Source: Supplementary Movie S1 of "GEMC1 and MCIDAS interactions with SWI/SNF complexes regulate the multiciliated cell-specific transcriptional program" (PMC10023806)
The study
The authors compare GEMC1 and MCIDAS, two proteins that switch on the gene program of multiciliated cells, which in normal tissue carry many motile cilia. For part of the work they built a culture model: the human glioblastoma line DBTRG-05MG carrying a doxycycline-inducible, FLAG-tagged GEMC1 or MCIDAS transgene. Cells are serum-starved, then given doxycycline and the Notch inhibitor DAPT (Day 0), with the BMP inhibitor noggin added at Day 3.

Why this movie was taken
It is live imaging of these cultures, to look at the behaviour of living cells alongside stainings of fixed cells. It is a single greyscale panel that appears to be transmitted light, with no fluorescent marker or labels visible. One cell is near the centre, with other cells or debris around it, partly out of focus. The caption gives only the movie number; which transgene this cell carries, the culture day, frame interval, duration and scale are not stated.

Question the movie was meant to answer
What movement, if any, is seen at the surface of the cell, where is it, and what is its character over time?

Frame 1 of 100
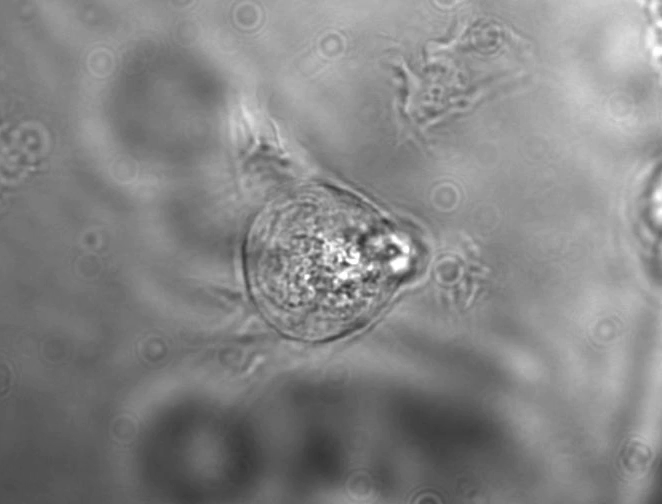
This glioblastoma cell comes from a line engineered to make GEMC1 or MCIDAS when given doxycycline. In normal multiciliated precursors, these coiled-coil proteins work with E2F4/5 and DP1 to switch on genes for mass centriole production and, with FOXJ1, for motile cilia. The new centrioles dock at the apical membrane as basal bodies and grow axonemes, whose dynein arms slide microtubules to produce a beat. Notch and BMP signalling both restrain this fate, hence the DAPT and noggin. The movie tests whether a tumour cell pushed down this path carries anything at its surface that moves, and whether it moves rhythmically like a cilium or irregularly like an actin-driven ruffle or bleb.

The cell is now largely rounded, with a smooth, well-defined edge, and probably only weakly spread. It tapers to one end, where highly refractile material gathers, and its cytoplasm is packed with granules, probably vesicles, lysosomes or lipid droplets. Streaked material fans from its opposite side and may be retraction fibres or a thin process; a frayed patch beyond the tapered tip could be membrane, debris or a cell fragment. No ciliary tuft can be identified with confidence, and a single still cannot show beating. Blurred neighbours lie at other heights, so some may be rounded up or loosely attached.

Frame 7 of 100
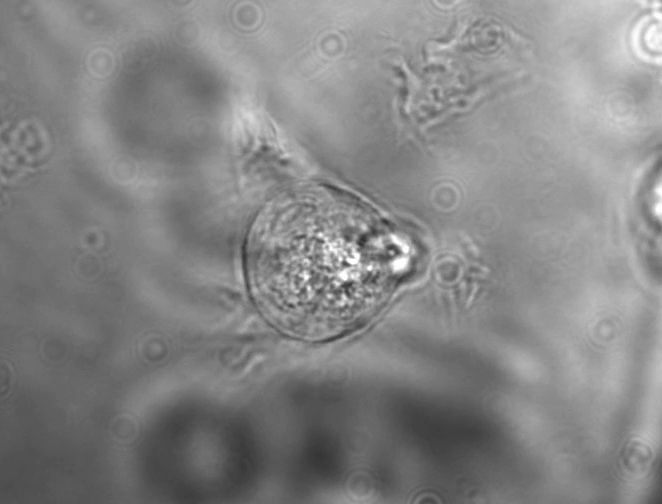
The central cell keeps its shape while its contents and one fringe of strands change slowly. Its rounded edge and tapered tip hold position, and the granules in its cytoplasm rearrange gradually against that fixed outline, hardly at all between neighbouring frames but noticeably over six. This is probably small vesicles and lipid droplets jostling thermally and being nudged by motors and the active cytoskeleton. Such motion suggests the cytoplasm is still fluid, though it does not by itself prove the cell is healthy.

At the surface, the clearest change is in a short bundle beside the flank opposite the tip, where a second strand draws out next to a thicker one while attached material nearby keeps its focus. It moves smoothly in one direction, as remodelling filopodia or retraction fibres would, without a repeating stroke. The refractile tip shows none either, no bleb or ruffle advances, and the frayed strands beyond the tip change only subtly.

The largest displacement lies elsewhere: two refractile bodies at the field's edge shift inward, while attached material stays put. They are probably loose cells or debris carried by the medium, and this drift cannot be credited to cilia.

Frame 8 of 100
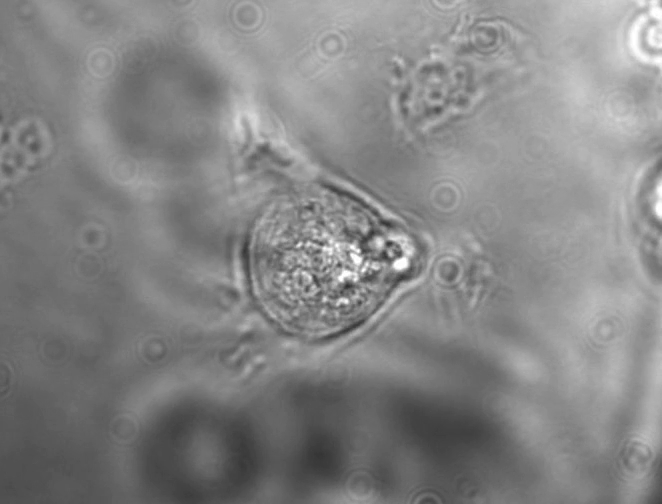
The cell shows no surface movement that can be credited to it over this step. The cell edge, its granules and the separate attached patches all change sharpness together, so the focal plane has probably shifted, and the fading of the frayed strands beyond the tip is not a stroke.

The new plane does show more of the cell's build. A few rounded, refractile bodies sit inside the tapered tip, probably large vesicles or lipid droplets held within the cytoplasm, which makes the bright tip less likely to be a ciliary tuft. A nearly straight margin runs from the tip to the process on the cell's shoulder, as expected if cortical actomyosin pulls the membrane taut between two anchorages, though tension is not measured here.

The granules look different again, but here refocusing and real motion cannot be separated; the earlier note's reading of fluid cytoplasm should therefore rest only on frames taken at steady focus.

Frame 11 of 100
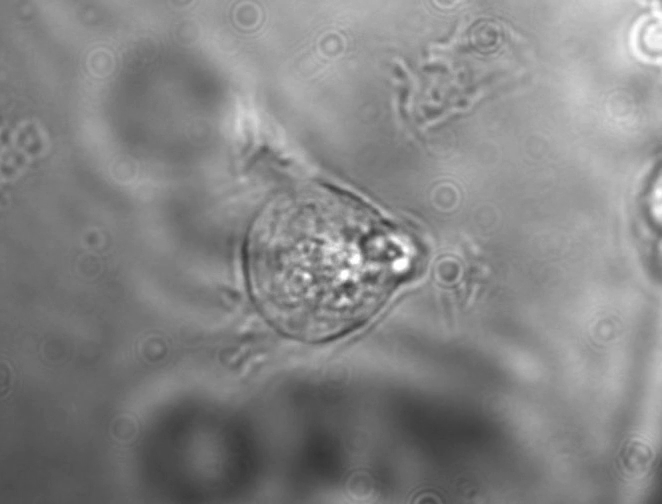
The cell remains quiet at its surface: while focus holds steady for most of this interval, the rounded edge, taut margin, refractile tip and frayed strands beyond it all keep their positions. A beating tuft would normally be caught at different stroke positions in successive frames. Its absence therefore argues against obvious beating in this plane, although very thin cilia, or cilia above or below it, could be missed.

The granules also largely keep their pattern during that steady stretch, including a ring-like body deep in the cytoplasm and the large vesicles or droplets near the tip. The stretch is only three frames long, and over it the granules change about as much as they did over an equally short span at the start. The cytoplasm therefore behaves as before, with crowding and cytoskeletal tethering probably keeping its movement slow.

The late coarsening of the granules is not cellular remodelling, because the detached patches blur at the same moment, pointing to another focal shift.

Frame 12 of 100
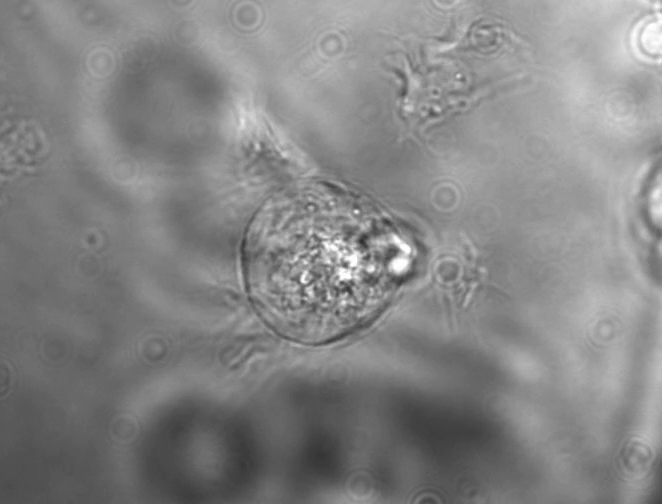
The cell shows no surface movement over this step. Its edge, its granules and the separate patches all change together, so this is another focal shift, now revealing a different level of the same cell.

At this level the cell body bulges beneath its shoulder, where the previous plane showed a nearly straight margin. The earlier tension reading can therefore apply at most to one height of the cell. Several small, round vesicles or lipid droplets come into view near that shoulder, and the process above it resolves into fine, roughly parallel strands, probably retraction fibres or a bundled protrusion.

The separate patch above the cell now shows discrete granules and thin spikes radiating from its rim. It is more likely an adherent cell fragment or small spread cell than shapeless debris. Similar strands lie beyond the tip. Spikes like these could be filopodia or retraction fibres; shape alone does not make them cilia, and none shows a stroke separable from refocusing.

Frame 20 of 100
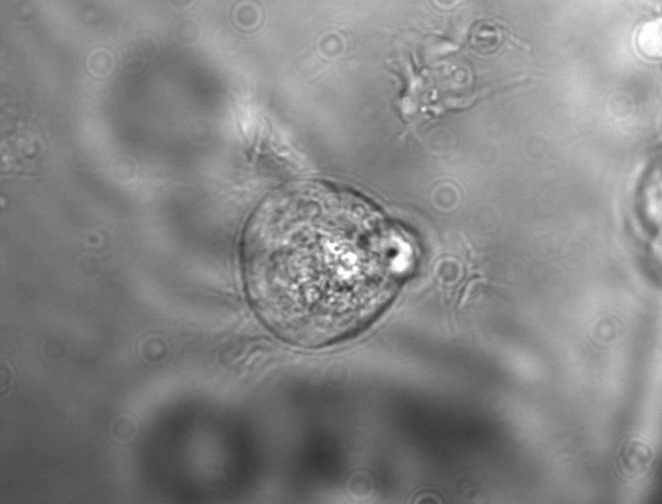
The cell body again stays still for most of this interval, while a fringe of strands beside the flank opposite the tip keeps reshaping. While focus is steady, its rounded edge, tapered tip and the spikes beyond the tip hold their positions, and the shoulder strands change only in texture. The flank bundle alone alters clearly, its two parallel strands spreading and thinning smoothly from frame to frame. That gradual change resembles remodelling filopodia or retraction fibres, and neither it nor the still margin shows beating or ruffling, though very thin or undersampled cilia remain possible.

Late in the interval the cell, the separate patch and the spikes change together, so another focal shift is the simplest explanation. The tip now appears as a rounded knob with a dark, round inclusion, probably a vesicle or droplet. It could resemble a bleb, but no growth can be separated from refocusing.

Beyond the tip, the strands now look forked. Cilia do not normally branch, so branched retraction fibres or crossing filopodia fit better. The refractile neighbour at the field's edge may have drifted slightly inward, but refocusing could also enlarge its outline.

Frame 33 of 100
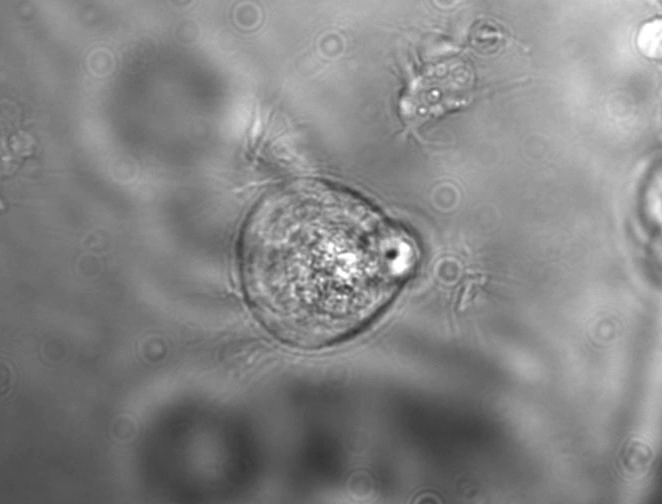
The cell begins to move a fan of fine strands at its shoulder while its body stays still. A focal shift occurs only in the first step; afterwards the rounded edge, the separate patch and its long spikes hold both position and sharpness. Over the same stretch the shoulder bundle loses its original pattern, as hair-like strands emerge one after another and spread toward the tapered-tip side of a brighter upright strand. With focus steady, this splaying is real movement. The hairs may be extending, or tilting into the focal plane from above or below.

Filopodia, retraction fibres or cilia could look like this. Change that is smooth from frame to frame, with no return, fits actin-based remodelling or release of strands from old attachments more easily than a beat. Fine strands beside the flank opposite the tip also multiply and spread, so the activity is not confined to one tuft.

The knob at the tip keeps its size and dark inclusion, so it is not behaving like a growing bleb; a stable protrusion or vesicle-filled lobe fits better. The forked strands beyond the tip now look more like short, overlapping pieces, which weakens my earlier argument that branching counts against cilia.

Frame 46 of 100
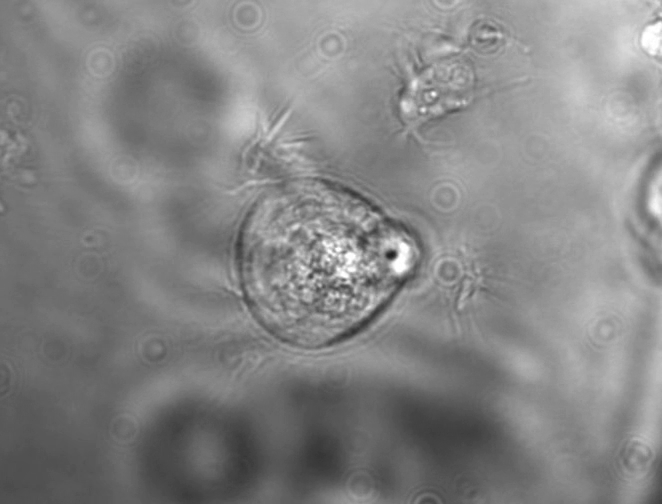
The cell swings its shoulder hairs toward the tapered tip, and this is now the clearest movement at its surface. The bundle separates into straight hairs splaying from a common base. A steep upper group and a shallower lower group both turn toward the cell surface, the lower one by about 15°. The swing is smooth from frame to frame and does not reverse. The separate patch, its spikes and the cell margin keep their position and sharpness throughout, so refocusing does not explain it, although some hairs may be tilting into the plane as they turn.

Straight, unbranched hairs could be microtubule-based cilia or actin-bundled filopodia; taut retraction fibres fit less well where the ends look free. A slow sweep about the base is known for filopodia in other cells, where the twisting actin shaft turns the tip over minutes (PMC8960877). A beating cilium would instead reverse repeatedly. Without a scale, clock or ciliary marker, the movement favours filopodia only moderately.

The rounded margin and tip knob hold steady, giving no sign of blebbing or ruffling, while the strands beyond the tip change shape gradually.

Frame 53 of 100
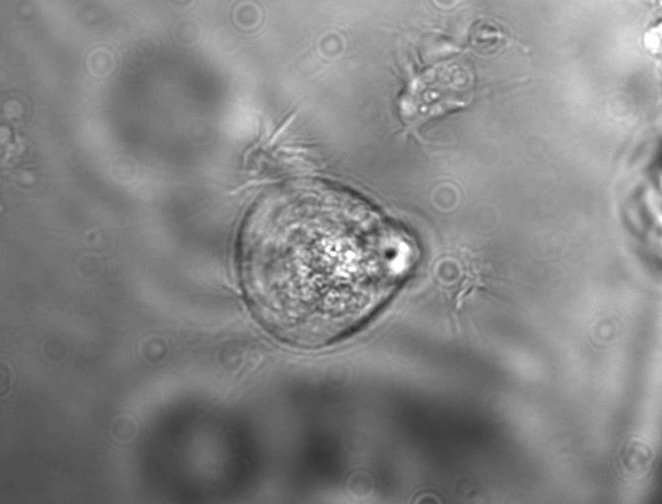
The cell keeps swinging its shoulder hairs in the same direction, without a return stroke. The lower group turns by roughly another 10°, the upper hairs by about 5°, and their base shifts slightly toward the cell, while the margin, tip knob and separate patch hold steady in position and focus. Because neighbouring frames join into one continuous sweep, a fast beat caught at chance positions is a poor explanation for these hairs. Slow active remodelling of filopodia, settling of a retracting process, or passive bending in moving medium could each produce it.

The strands beyond the tip also reshape, their short pieces shifting and joining while focus is constant, so the cell or a membrane remnant is remodelling there too.

The refractile neighbour at the field's edge changes strongly: its bright body shifts and reshapes, then blurred, finger-like bands and a dark region enter above it. Probably a loose cell or cluster is rolling or drifting. Because it lies out of focus, those bands cannot be called cilia, and its motion could come from medium flow, its own activity or hidden cilia.

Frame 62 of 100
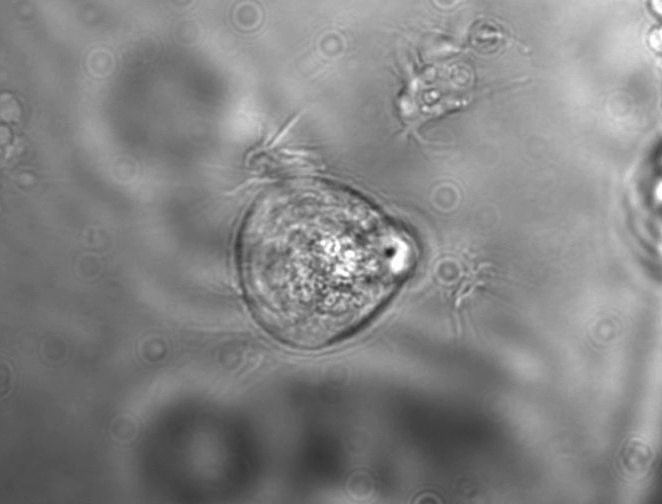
The cell continues to fold its shoulder hairs down toward its surface on the tapered-tip side. The lower hairs turn by a few more degrees, while the upper ones keep nearly the same tilt and are carried down with their base, so the fan's footing is moving as well as its shafts. The cell body and the separate patch's long spikes stay put in steady focus, which makes refocusing an insufficient explanation. A base that shifts with the hairs fits a remodelling or retracting process at least as well as weak flow bending flexible shafts. The strands beyond the tip rearrange substantially too, curling into bent pieces. Neither site shows a rhythm.

The loose neighbour at the field's edge appears to turn rather than simply drift past. Its blurred bands sweep steadily in one direction along its rim, and the dark region and a bright body follow, while its outer boundary shifts far less. That fits a rounded cell or cluster rolling, perhaps against a tether. In other systems, ciliated clusters can spin under their own beating, but medium flow could turn this one too, and no cilia are resolved on it.

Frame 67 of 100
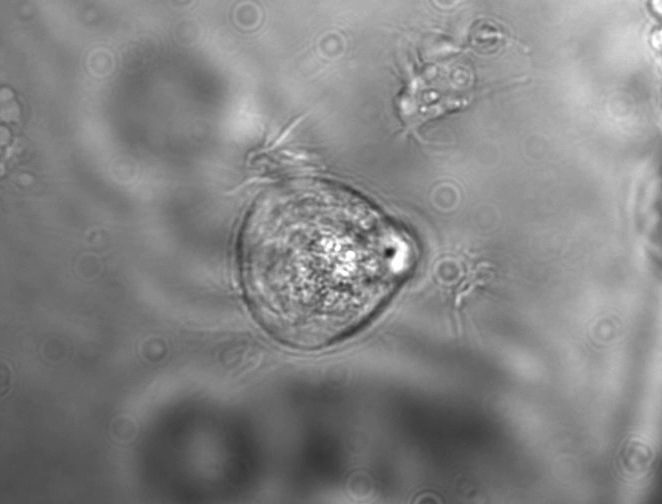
The loose neighbour at the field's edge now withdraws as well as turning, so it is not simply spinning in place. Its dark region and bright body slide along the rim and out of view, and its outer boundary retreats quickly at first. Paler bands then remain at the edge with little further retreat. A lobed or irregular cell cluster rolling past would do this as a less protruding side comes round. The last note's suggestion of a steady outer boundary therefore no longer holds. Medium flow, a tether or its own hidden cilia could still drive it.

The central cell's margin and tip knob stay still, as do the separate patch's long spikes. Its shoulder hairs keep turning toward the surface more slowly than before: the lower group dips by a few degrees, and the longest upper hairs look slightly curved, again without a return stroke. The sweep is running down rather than reversing, which a ciliary beat would do. Passive bending and slow actin remodelling both remain possible, and no rhythm appears.

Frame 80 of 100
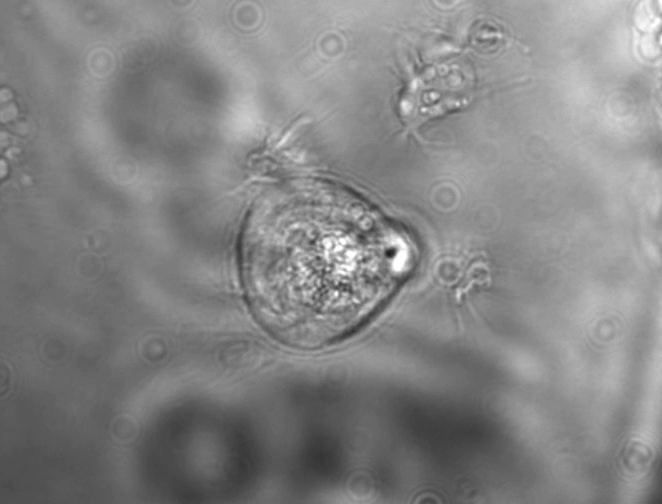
The cell's shoulder hairs finish most of their sweep and settle. The lower group dips further until it lies almost against the cell surface and can no longer be followed as separate shafts. The longest upper hairs curve at their ends, and a faint, longer hair appears beside them. The margin, the separate patch and its spikes keep their position and sharpness, so these changes belong to the hairs rather than to refocusing. No hair swings back.

The strands beyond the tip change most, bending up into a hooked, nearly closed loop. A flexible membrane fold or curling retraction fibres would do this; a stiff cilium would not. The tip knob stays fixed, showing no blebbing.

The loose neighbour at the field's edge keeps withdrawing, its pale bands thinning and slipping almost out of view, while a chain of rounded, refractile bodies enters further along the same edge. These could be another lobe of one cluster rolling round, or a separate group of vesiculated cells or fragments carried in. The lobed cluster at the opposite edge also rearranges, so several weakly held bodies are moving. Medium motion is a simple explanation, but self-generated movement is not excluded.

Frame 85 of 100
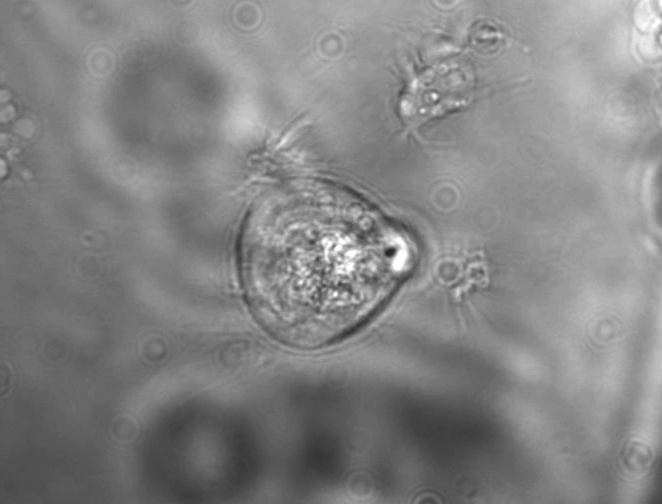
The loose neighbour at the field's edge comes back into view, its dark body and bright rim bulging inward beside the central cell's tip, fastest around the middle of the interval and then more slowly. A lobed cluster turning to bring another lobe round would explain this, as would rocking on a tether or a second body arriving. From the same side a broad, soft shadow begins to spread across the field and over the separate patch, probably cast by a floating cell or clump far out of focus. It shows that something is travelling through the medium and makes the patch's contrast flicker without refocusing it. At the opposite edge a rounded lobe of the cluster enlarges steadily, either swelling like a bleb or rolling into view.

The central cell's margin and tip knob stay fixed. Its shoulder hairs now barely move, a small change compared with their earlier sweep. The strands beyond the tip are still active and close from a hooked outline into a compact, beaded one in steady focus, so they are really bending or folding. Neither site shows a repeating stroke.

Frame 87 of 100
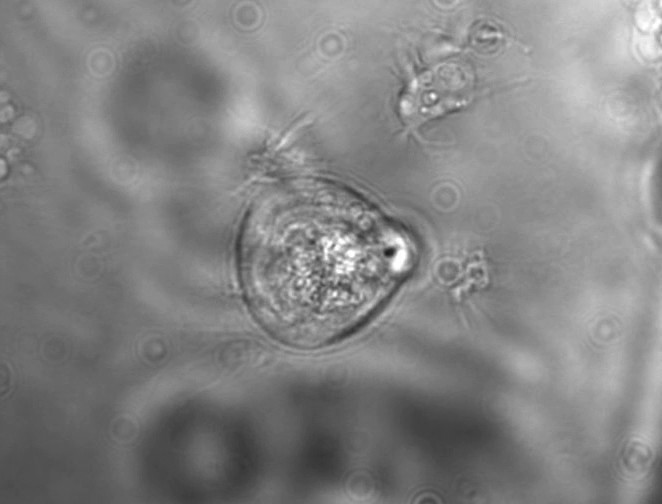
A floating body is passing over the scene while the central cell holds still. A very blurred shadow with a brighter centre spreads from the separate patch toward the cell's tip and shoulder. It is probably a loose cell or clump high in the medium, and its passage explains the changes in contrast of the patch's vesicles and the strands beyond the tip. Their fine outlines stay the same, so they are not remodelling noticeably over these three frames.

The cell's rounded margin, tip knob and shoulder hairs hold their positions, with no stroke, bleb or ruffle. Hairs that do not shift as loose material starts to cross above them are not easily pushed in this plane, although flow near the cell may be weaker than flow higher up.

The loose neighbour beside the tip creeps only marginally further inward, so the faster bulging seen just before has nearly stopped. It moves far less than the drifting body, which suggests that it is tethered or resting on something.

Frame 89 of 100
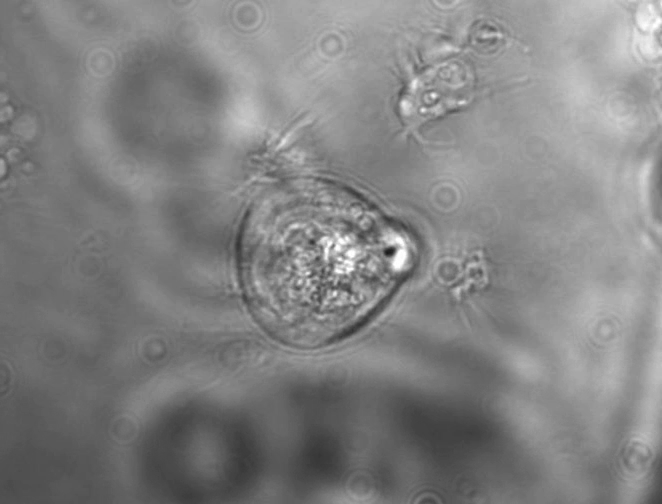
The floating body drifts on over the patch and toward the central cell, moving roughly half a cell width per frame. Its bright centre clears the patch as its dark surround sweeps across the cell and its hairs. This is direct evidence that material moves through the medium here, unless the body propels itself.

The cell's surface does not respond: its rounded margin, tip knob and shoulder hairs keep their positions, and no stroke, bleb or ruffle appears. The hairs differ only in shading, with no measurable swing at their bases or free ends. Their slow lean has therefore paused or become too small to detect, and their stillness now weakens the idea that passing flow alone bent them earlier, although flow at their level may differ.

The loose neighbour beside the tip barely creeps inward, while the rounded lobe of the cluster at the opposite edge keeps enlarging, before the bright centre has reached it. That lobe may be swelling or turning into view for its own reasons.

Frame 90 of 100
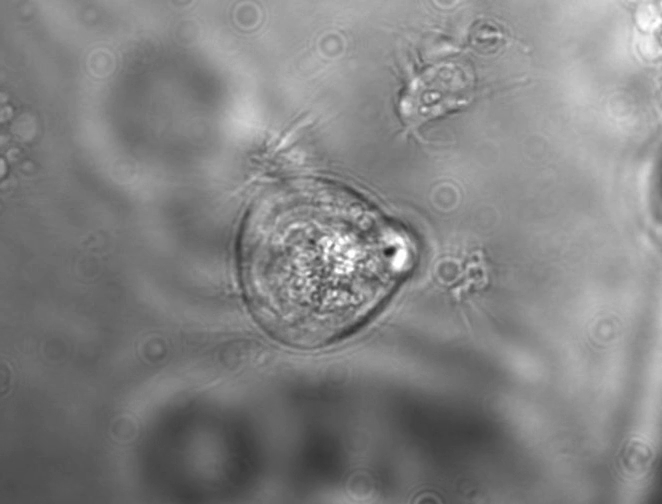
The floating body's shadow lies over the central cell in this single-frame step, its brighter centre crossing near the shoulder. The cell itself shows no resolvable surface movement: its margin, tip knob and splayed shoulder hairs keep their positions, as do a few short, fine projections on the flank opposite the tip, which could be filopodia, retraction fibres or short cilia. A cilium beating in focus could shift noticeably between two frames, but one step may also catch it at the same phase, so this mainly adds to the quiet stretch.

The hairs' failure to deflect as the body passes close to them in projection suggests that they are anchored and fairly stiff, or that the body is drifting well above them.

The loose neighbour beside the tip barely changes. Vesicles in the separate patch look different mainly in shading as the shadow moves off, while the patch's rim and spikes stay put.

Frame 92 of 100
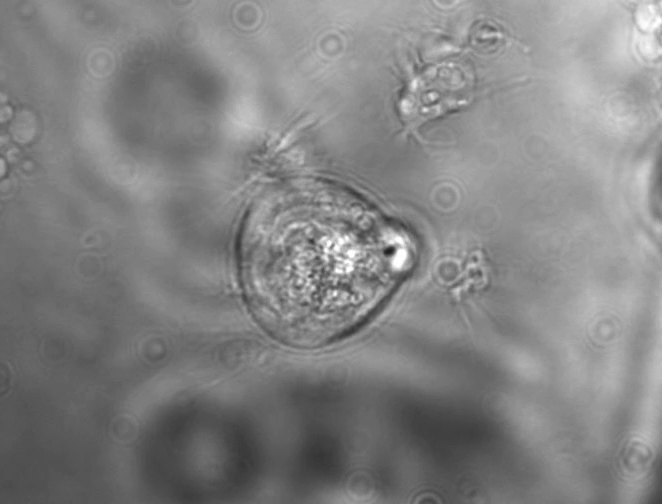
The floating body passes beyond the central cell toward the cluster at the far edge, and the cell again shows no surface movement it can be credited with. Its margin and tip knob hold their positions, and the splayed shoulder hairs keep their angles and spread, with no stroke or further lean. The short projections on the flank opposite the tip also stay put.

What changes most is shading. The moving shadow brightens and darkens the cell, the patch and the far cluster in turn, while the fine detail of the attached structures stays sharp. These unconnected bodies are therefore neither active together nor refocused together. The rounded lobe of the far cluster is an exception: it is larger than before, with a clear smooth outline, as a swelling bleb or a lobe turning into view would be.

The loose neighbour beside the tip barely moves. Because consecutive frames of the hairs are almost identical, an undersampled beat would have to be caught at the same phase each time, which is unlikely.

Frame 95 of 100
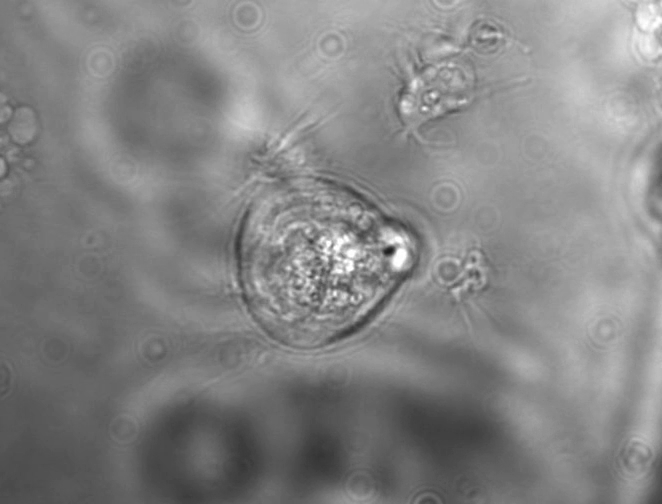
The central cell's shoulder hairs look longer and more continuous as the floating body's shadow leaves the field. Faint shafts now continue beyond the older hair ends on the tapered-tip side, while the patch, its spikes and the cell margin keep their sharpness. Refocusing is therefore a poor explanation; the hairs may be extending, or tilting so that more of each shaft lies in the focal plane. Slow lengthening fits filopodia, whose actin cores grow at the tip, better than a ciliary stroke, but tilting cannot be excluded. The splay stays nearly the same and no hair swings back.

The margin, tip knob and short flank projections hold position. The compact strands beyond the tip keep folding slightly.

The loose neighbour beside the tip bulges further inward, its dark body and bright rim showing more, so its pause has ended. As focus is steady, this advance is real. Slow rocking or weak medium flow remains sufficient, and nothing ties its motion to the central cell's hairs.

